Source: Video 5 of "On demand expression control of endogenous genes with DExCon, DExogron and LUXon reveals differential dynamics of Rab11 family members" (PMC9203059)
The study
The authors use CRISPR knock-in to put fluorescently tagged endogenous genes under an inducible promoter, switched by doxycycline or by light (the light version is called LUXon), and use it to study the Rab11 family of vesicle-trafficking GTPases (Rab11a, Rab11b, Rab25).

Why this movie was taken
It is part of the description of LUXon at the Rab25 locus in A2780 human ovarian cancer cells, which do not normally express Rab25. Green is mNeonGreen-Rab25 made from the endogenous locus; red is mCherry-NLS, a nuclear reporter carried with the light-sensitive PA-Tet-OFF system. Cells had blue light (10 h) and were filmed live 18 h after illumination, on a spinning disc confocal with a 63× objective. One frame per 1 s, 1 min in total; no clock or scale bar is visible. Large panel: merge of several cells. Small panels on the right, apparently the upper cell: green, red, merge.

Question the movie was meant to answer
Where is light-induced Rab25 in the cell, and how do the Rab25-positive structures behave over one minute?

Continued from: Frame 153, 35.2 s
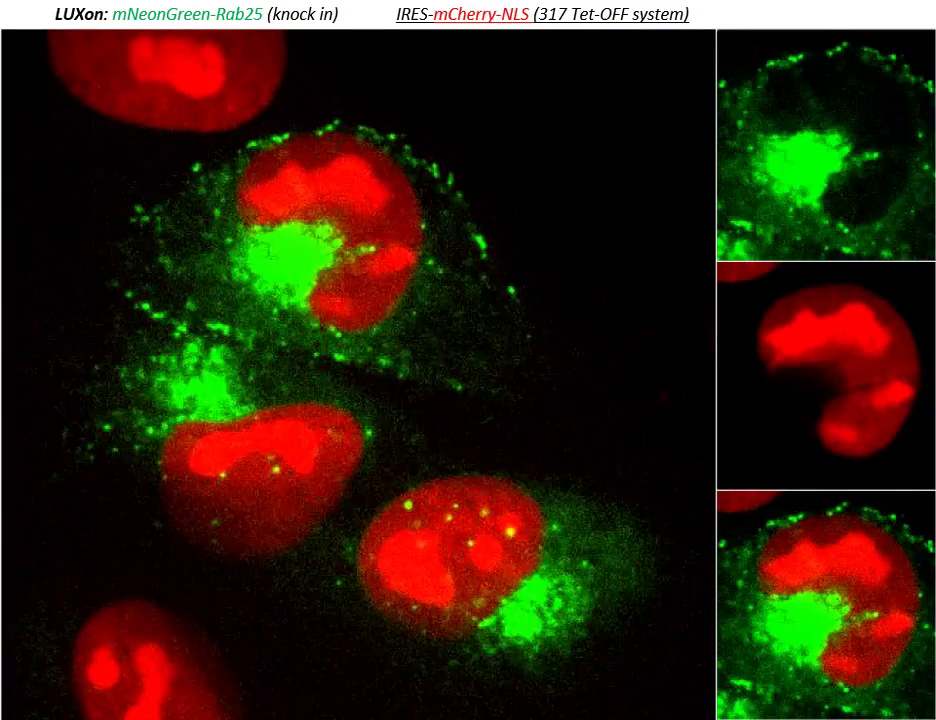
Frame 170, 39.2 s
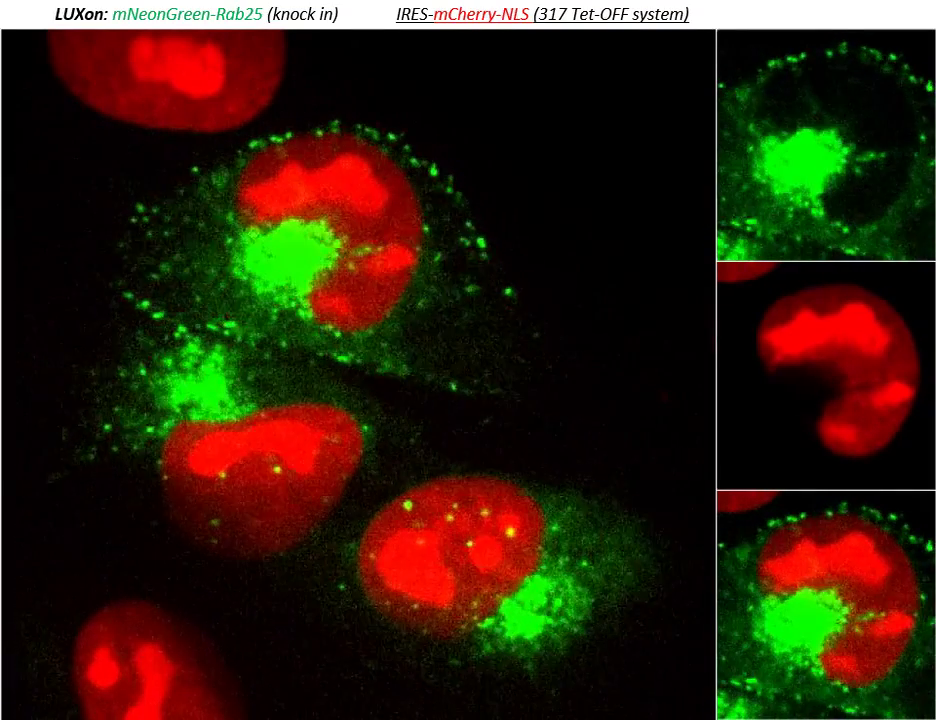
The Rab25 carriers at the upper cell's free edge separate again while remaining along the cortex. Over the nucleus and down the adjoining margin, the short, nearly continuous segments seen at 35.2 s resolve by about 38 s into a row of mostly distinct puncta. That weighs against lasting fusion into tubules and favours carriers briefly crowding at cortical sites, though focus could contribute. No stream of carriers links this row to the juxtanuclear compartment, and the isolated far punctum stays nearly in place, so local movement and long pauses still coexist.

In the nuclear cleft, the coarse beads give way to a fainter, thinner slanting strand by 39.2 s, its tip slightly farther out than at 35.2 s. From about 37 s a short second spur of Rab25 appears beside the strand's base, over the edge of the lower nuclear lobe: the strand may branch there, or another vesicle may have come into focus. The compartments in all three cells remain anchored, with only their granular margins changing.

Over the middle nucleus, a small Rab25 spot beside a fixed one fades. A faint spot came and went at this same site at 7–11 s, so a nearly fixed body dipping in and out of the optical section is likelier than a passing vesicle.

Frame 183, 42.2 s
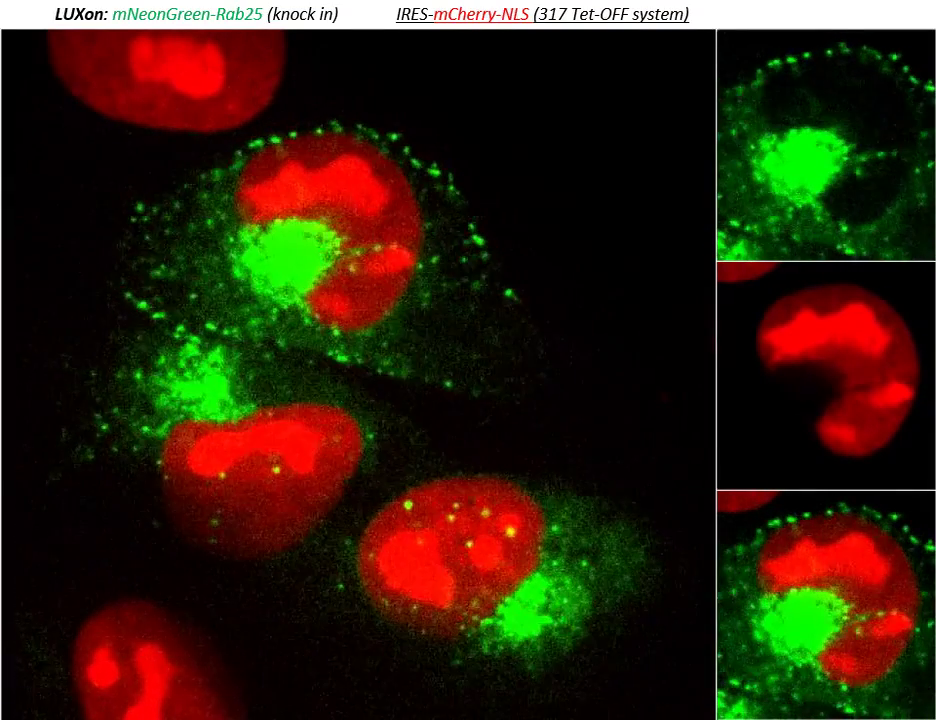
The Rab25 carriers in the upper cell's nuclear cleft separate into a file, while the compartments they border stay anchored. The faint slanting strand of 39.2 s becomes, by 42.2 s, a gently curved row of distinct beads that reaches clearly farther along the cleft, by roughly two-fifths of the strand's length. This favours vesicles spaced along a common path, probably a microtubule, although a beaded tubule shifting through focus could look the same. The strand only regains about the reach it had in the movie's first seconds and nothing leaves it, so this is not evidence of export.

At the cell contact, puncta in the oblique file change spacing but keep their path. At the upper cell's free edge, the row beside the nucleus becomes more evenly spaced, again without fusing into a continuous tubule. The middle cell's cluster loosens at its outer margin while its dense core stays against the nucleus, as expected of packed, exchangeable membranes. The spots over the two lower nuclei remain fixed.

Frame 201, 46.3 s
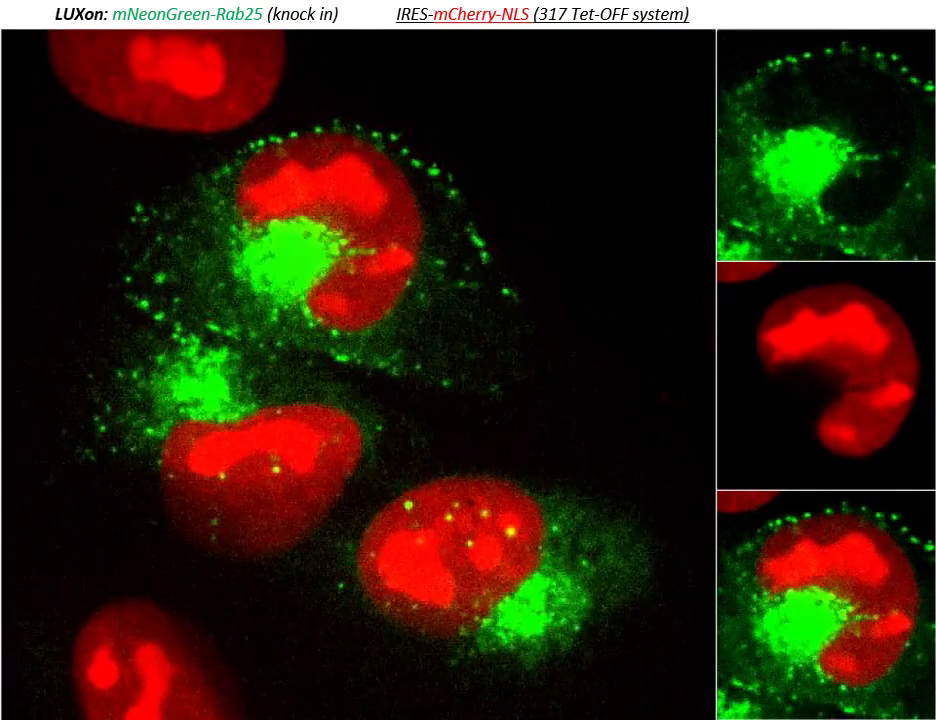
A Rab25 carrier makes a short directed run in the upper cell: between 42 and 46 s a single punctum slides along the outer side of the lower nuclear lobe, always the same way, covering about a tenth of the nucleus's width. A motor on a microtubule close to the nucleus could do this; so could actin-based transport, since actin tracks lie alongside Rab25 endosomes in A2780 cells (PMC12227070). Its destination is not seen.

The upper compartment puts out short extensions again while its core stays anchored. By 46.3 s, finger-like projections and nearby puncta line its lower side, where similar fingers shortened around 24 s. The edge therefore seems to extend and retract repeatedly. Tubules or vesicles crowding the margin could both do this, and none visibly detaches.

In the nuclear cleft, the separate beads of 42.2 s draw into a thin straight line that still has its full length at 44–45 s; within another second its outer part is reduced to a faint spot, leaving a shorter segment next to the cluster. This return to a continuous form weakens my last preference for separate vesicles: a flexing, beaded tubule fits equally well.

The isolated punctum at the far margin keeps its brightness and now has a faint tail on its outer side. The cortical row over the nucleus keeps its path.

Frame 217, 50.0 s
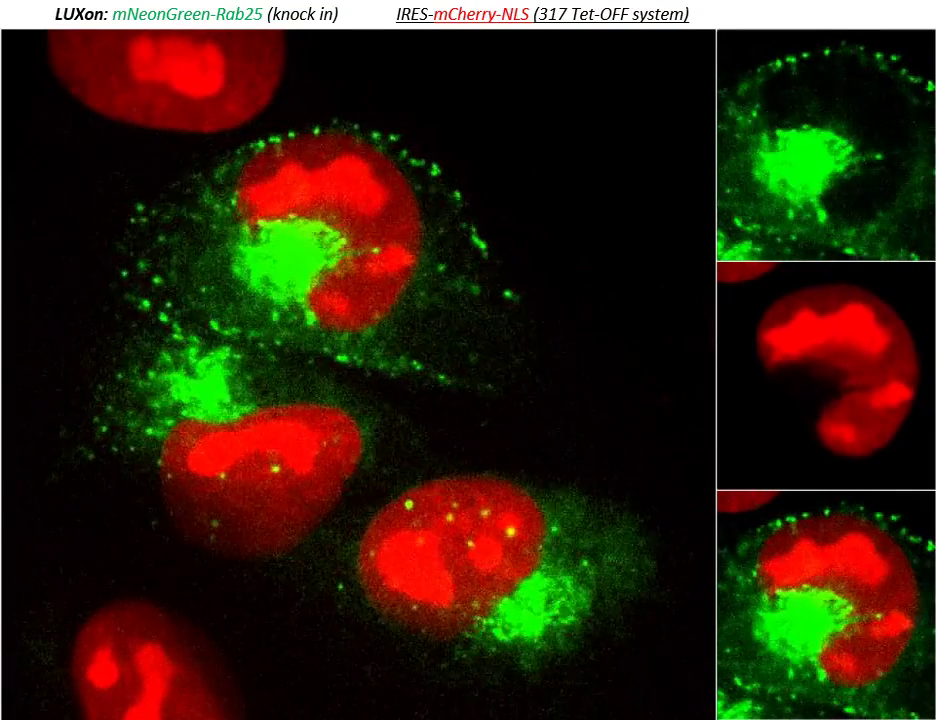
The upper cell's Rab25 compartment stretches a finger along the lower nuclear lobe while its core stays anchored. The finger is bright along most of its length at 48–49 s; by 50.0 s its Rab25 has gathered in the distal half, leaving a dimmer neck, and the neighbouring finger is reduced to an isolated spot. A tubule swelling at its tip would look like this, as would vesicles moving outward in a file, and nothing has visibly detached. Toward the nuclear cleft, the cluster's margin opens into small loops and gaps, as expected of interwoven tubules or packed vesicles.

In the cleft, the strand thins while its bright outer bead moves outward between 47 and 50 s, by about a fifteenth of the nucleus's width. Rab25 membrane can therefore travel along this channel, though the bead does not leave it.

On the free margin near the far punctum, puncta draw into a short elongated segment by 49–50 s, while carriers beneath the nucleus realign along the contact with the middle cell. Both resemble earlier, reversible cortical crowding.

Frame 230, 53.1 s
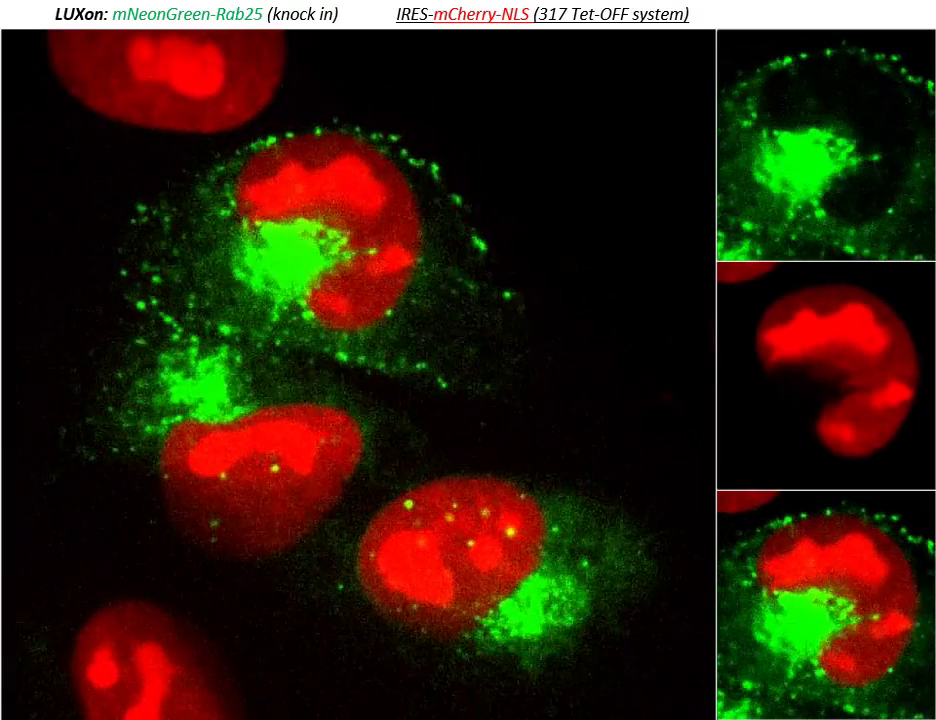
The upper cell's Rab25 compartment opens further into a meshwork on its side facing the nuclear cleft, while its core stays anchored. The loops and gaps seen there at 50.0 s persist to 53.1 s, which makes flicker less likely and supports interwoven tubules or packed vesicles at the edge. The finger beside the lower nuclear lobe loses most of its neck: from about 52 s its tip is a bright knob beyond a dim gap, with a small spot nearer the cluster. This is how a carrier about to be shed could look, but a neck too thin to see or out of focus would look the same, and the knob stays where it is.

In the cleft, small beads again partly bridge the gap to the outer bead, which stops advancing and slips back slightly. Movement both ways argues against steady export.

A small solitary carrier that has been crossing the upper cell's cytoplasm since about 41 s ends its run by 53 s beside the outer end of the oblique file, a net move of about a quarter of the nucleus's width. A few carriers therefore do make directed runs toward the edge, though this one was not seen leaving the cluster.

At the contact, the realigned row breaks into distinct puncta and small clumps, while the punctum at its far end stays bright. On the free margin, the elongated segment persists, only slightly shorter than at 51 s, so this crowding lasts several seconds.

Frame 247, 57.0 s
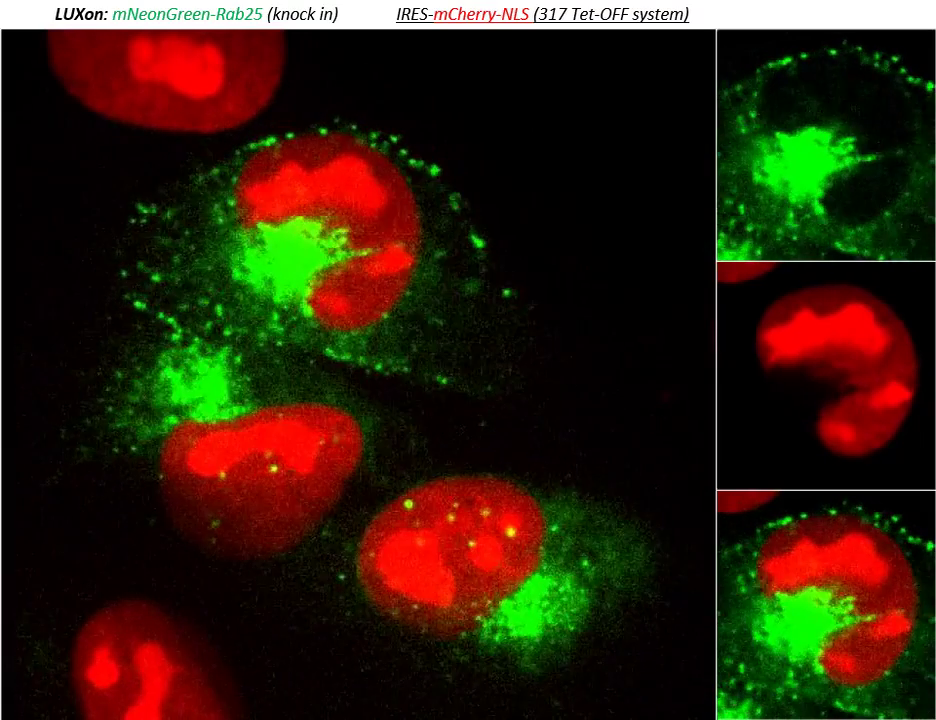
The Rab25 strand in the upper cell's nuclear cleft becomes continuous again while its parent compartment stays anchored. From 53.1 to about 55 s it is a few beads ending in a bright outer one, which drifts back toward the cluster. By 57.0 s the gap to the cluster has closed, and a thin, faint, slanting line runs past the bead's former site to a dim patch near the cleft's outer end. Rab25 now lies slightly farther along the cleft than at any earlier time, through a tubule extending or vesicles moving outward, although a tubule tilting into focus would look similar. Nothing clearly detaches, so this is not yet evidence of export.

The loops on the cluster's cleft-facing side partly fill in. Beside the lower nuclear lobe, the knob at the finger's tip lengthens toward the cluster around 55 s and is joined to it again by 57.0 s. Its separation at 53 s was therefore not a lasting release; a tubule whose neck thins and refills, or vesicles closing up, would fit.

At the contact with the middle cell, puncta draw into a tighter line beneath the nucleus from about 55 s, repeating the earlier cortical crowding, while one carrier leaves this contact and moves into the upper cell's cytoplasm. The isolated far punctum stays nearly in place.

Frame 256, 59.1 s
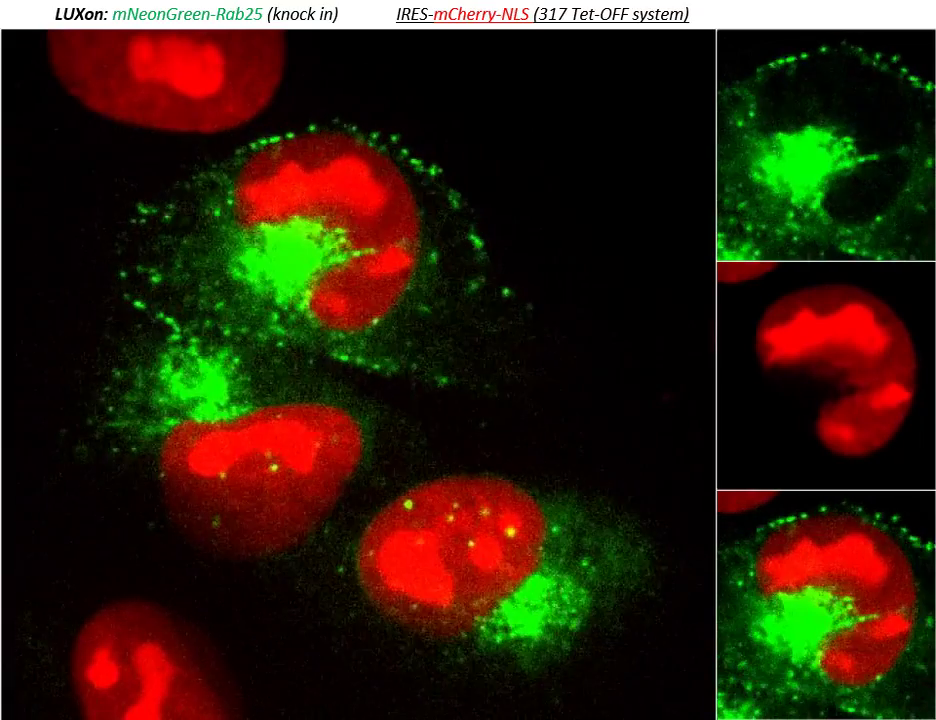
The strand in the upper cell's nuclear cleft shortens again: by 59.1 s it is a line ending in a bead, separated by a gap from a dim Rab25 patch near the cleft's outer end. A flexing tubule whose middle has left the optical section would look like this, but so would a small carrier left behind, and the patch is too faint to decide.

The finger beneath the upper cluster collapses between 58 and 59 s, its bright knob disappearing as Rab25 gathers at the margin, most simply by drawing back in. The middle cell's Rab25 compartment loosens, its upper side opening into loops and gaps by 59.1 s while its core stays against the nucleus. The oblique file's inner end now approaches this margin, so my assignment of the file to the upper cell's cortex remains uncertain.

Over the upper nucleus, cortical puncta crowd into short segments again, and a small carrier creeps along the outer side of the lower nuclear lobe in one direction. Over the minute, light-induced Rab25 occupies anchored juxtanuclear compartments with restless margins, plus mobile and paused peripheral carriers, a few of which make short directed runs. This is consistent with dynamic recycling membranes, though cargo delivery and fusion were not shown.

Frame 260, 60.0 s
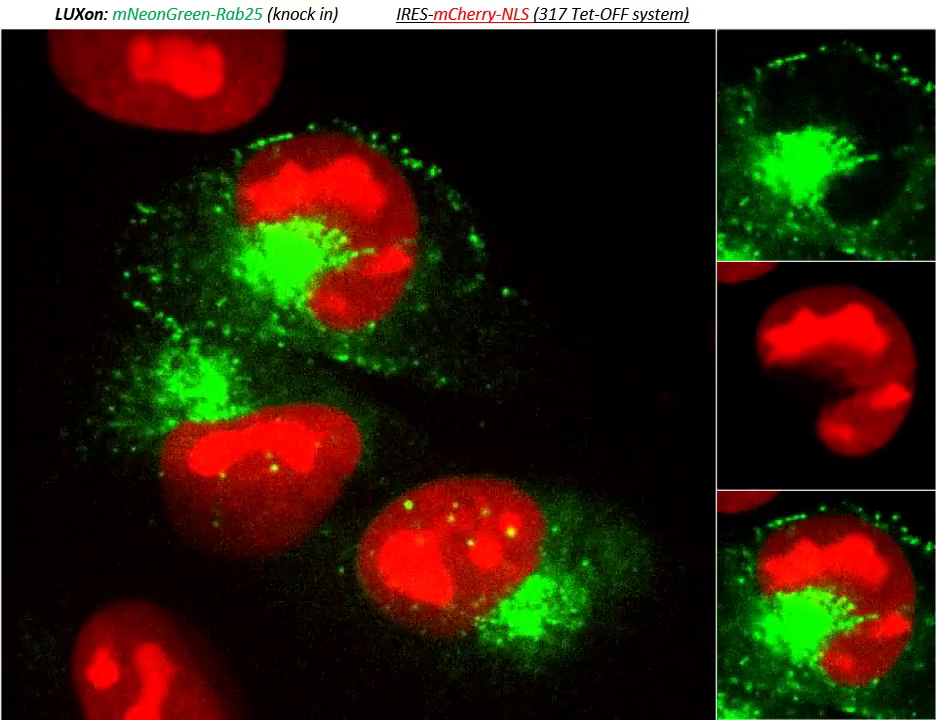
In this last second the Rab25 carriers make one more small rearrangement at the cortex while all three juxtanuclear compartments stay anchored. Over the upper nucleus, the neighbouring puncta close into a nearly continuous segment, while those farther along the same margin remain separate. This repeats the earlier crowding, which always came apart again, so it is no evidence of fusion.

The cleft strand remains short and beaded, and the dim patch persists beyond a now dark gap near the cleft's outer end, so a piece may have separated there. The middle cell's compartment keeps its loosened, looped upper side. The carrier beside the lower nuclear lobe moves on in the same direction without dimming; since 53 s it has covered about a tenth of the nucleus's width, which supports slow, directed movement along the nucleus.

Light-induced Rab25 thus ends the minute in the same pools where it began, as expected if membranes exchange locally around stable stores, although the net direction of cargo traffic remains unknown.

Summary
Rab25 is a Rab11-family GTPase that marks recycling endosomes and recruits the motors and effectors that move cargo. A2780 cells normally keep the gene silent, so mNeonGreen-Rab25 here reports light-induced expression. From 0.0 s, three cells hold Rab25 in a dense juxtanuclear compartment, probably around the centrosome. The upper and middle cells also carry many puncta; the lower-right cell has few and mostly a cytosolic haze. The compartments stay anchored while their margins change. Fingers under the upper cluster appear by 6–7 s, shorten at 22–24 s leaving one tip as a separate spot, and grow again by 46.3 s; one gathers its Rab25 in a distal knob by 50.0 s, is nearly cut off at 52–53 s, rejoins by 57.0 s and collapses by 59.1 s. Loops open toward the nuclear cleft at 50.0–53.1 s. Cortical puncta repeatedly crowd into rows and separate, as at the cell contact (14.1–35.2 s) and over the upper nucleus (35.2–39.2 s, again at 60.0 s). The far punctum I called fixed creeps inward by about a twelfth of the nucleus's width between 18 and 60.0 s, far more than the nucleus shifts, so the cell margin there may be retracting locally.

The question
The movie answers the location clearly and the behaviour partly. In all three expressing cells, Rab25 is mainly juxtanuclear; cortical rows are clearest in the upper cell (0.0, 32.2 and 60.0 s). This matches the perinuclear vesicles seen when endogenous Rab25 was reactivated with doxycycline in A2780 cells (PMC12227070). Over one minute the large compartments stay anchored while their edges remodel, and smaller carriers shift, align and disperse: the upper cell's puncta pattern loses about half its resemblance to itself in 5 s and most of it in 20 s. A few carriers make directed runs: along the nucleus (40–47 and 53–60 s), across the cytoplasm to the edge (41–53 s), and inward from the cell contact (52–59 s). Spots over the lower-right nucleus keep place and brightness, so a shift of focus across the whole field does not explain these changes, though single structures may still leave the section. This fits recycling membranes better than inert aggregates. Endosome identity, net transport direction, cargo delivery and fusion are not shown: there is no organelle, cargo or membrane marker, and no carrier was followed from cluster to edge.

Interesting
1. Rab25 puncta repeatedly form cortical rows, nearly continuous over the upper nucleus at 60.0 s. Carriers may be held at the cortex, where myosin-Vb tethers peripheral endosomes in HeLa cells (PMC2533098), or run along microtubules or actin parallel to the edge. The alignment is clear; its cause is not. Membrane, actin and microtubule labels, nocodazole, and TIRF of a pH-sensitive cargo would separate docking, tracks and fusion.

2. A Rab25 strand occupies the upper cell's nuclear cleft all minute. It beads and breaks, lengthens by 42–45 s, shortens within a second or two, sends a bead outward at 47–50 s and back by 56 s, and ends with a dim patch beyond a gap (57.0–60.0 s). Membrane clearly moves both ways along this channel; whether as a tubule or vesicles, and whether any leaves, is uncertain. In other cells late endosomes enter nuclear envelope invaginations (PMC5362417). Faster 3D imaging with nuclear-envelope and microtubule markers, or correlative electron microscopy, would test this.

3. Small spots over the two lower nuclei mostly hold position, unlike cytoplasmic carriers. A 3D projection of the same cells (the paper's Video 6) places many of them within the nuclear outline even when viewed obliquely or nearly edge-on. The two non-expressing nuclei have mCherry but none, so mCherry bleed-through is unlikely. They could be vesicles in nuclear folds or tagged protein collected inside the nucleus. I am confident they persist, not what they are. Z-stacks with a lamin marker, and unilluminated or untagged controls, would help.

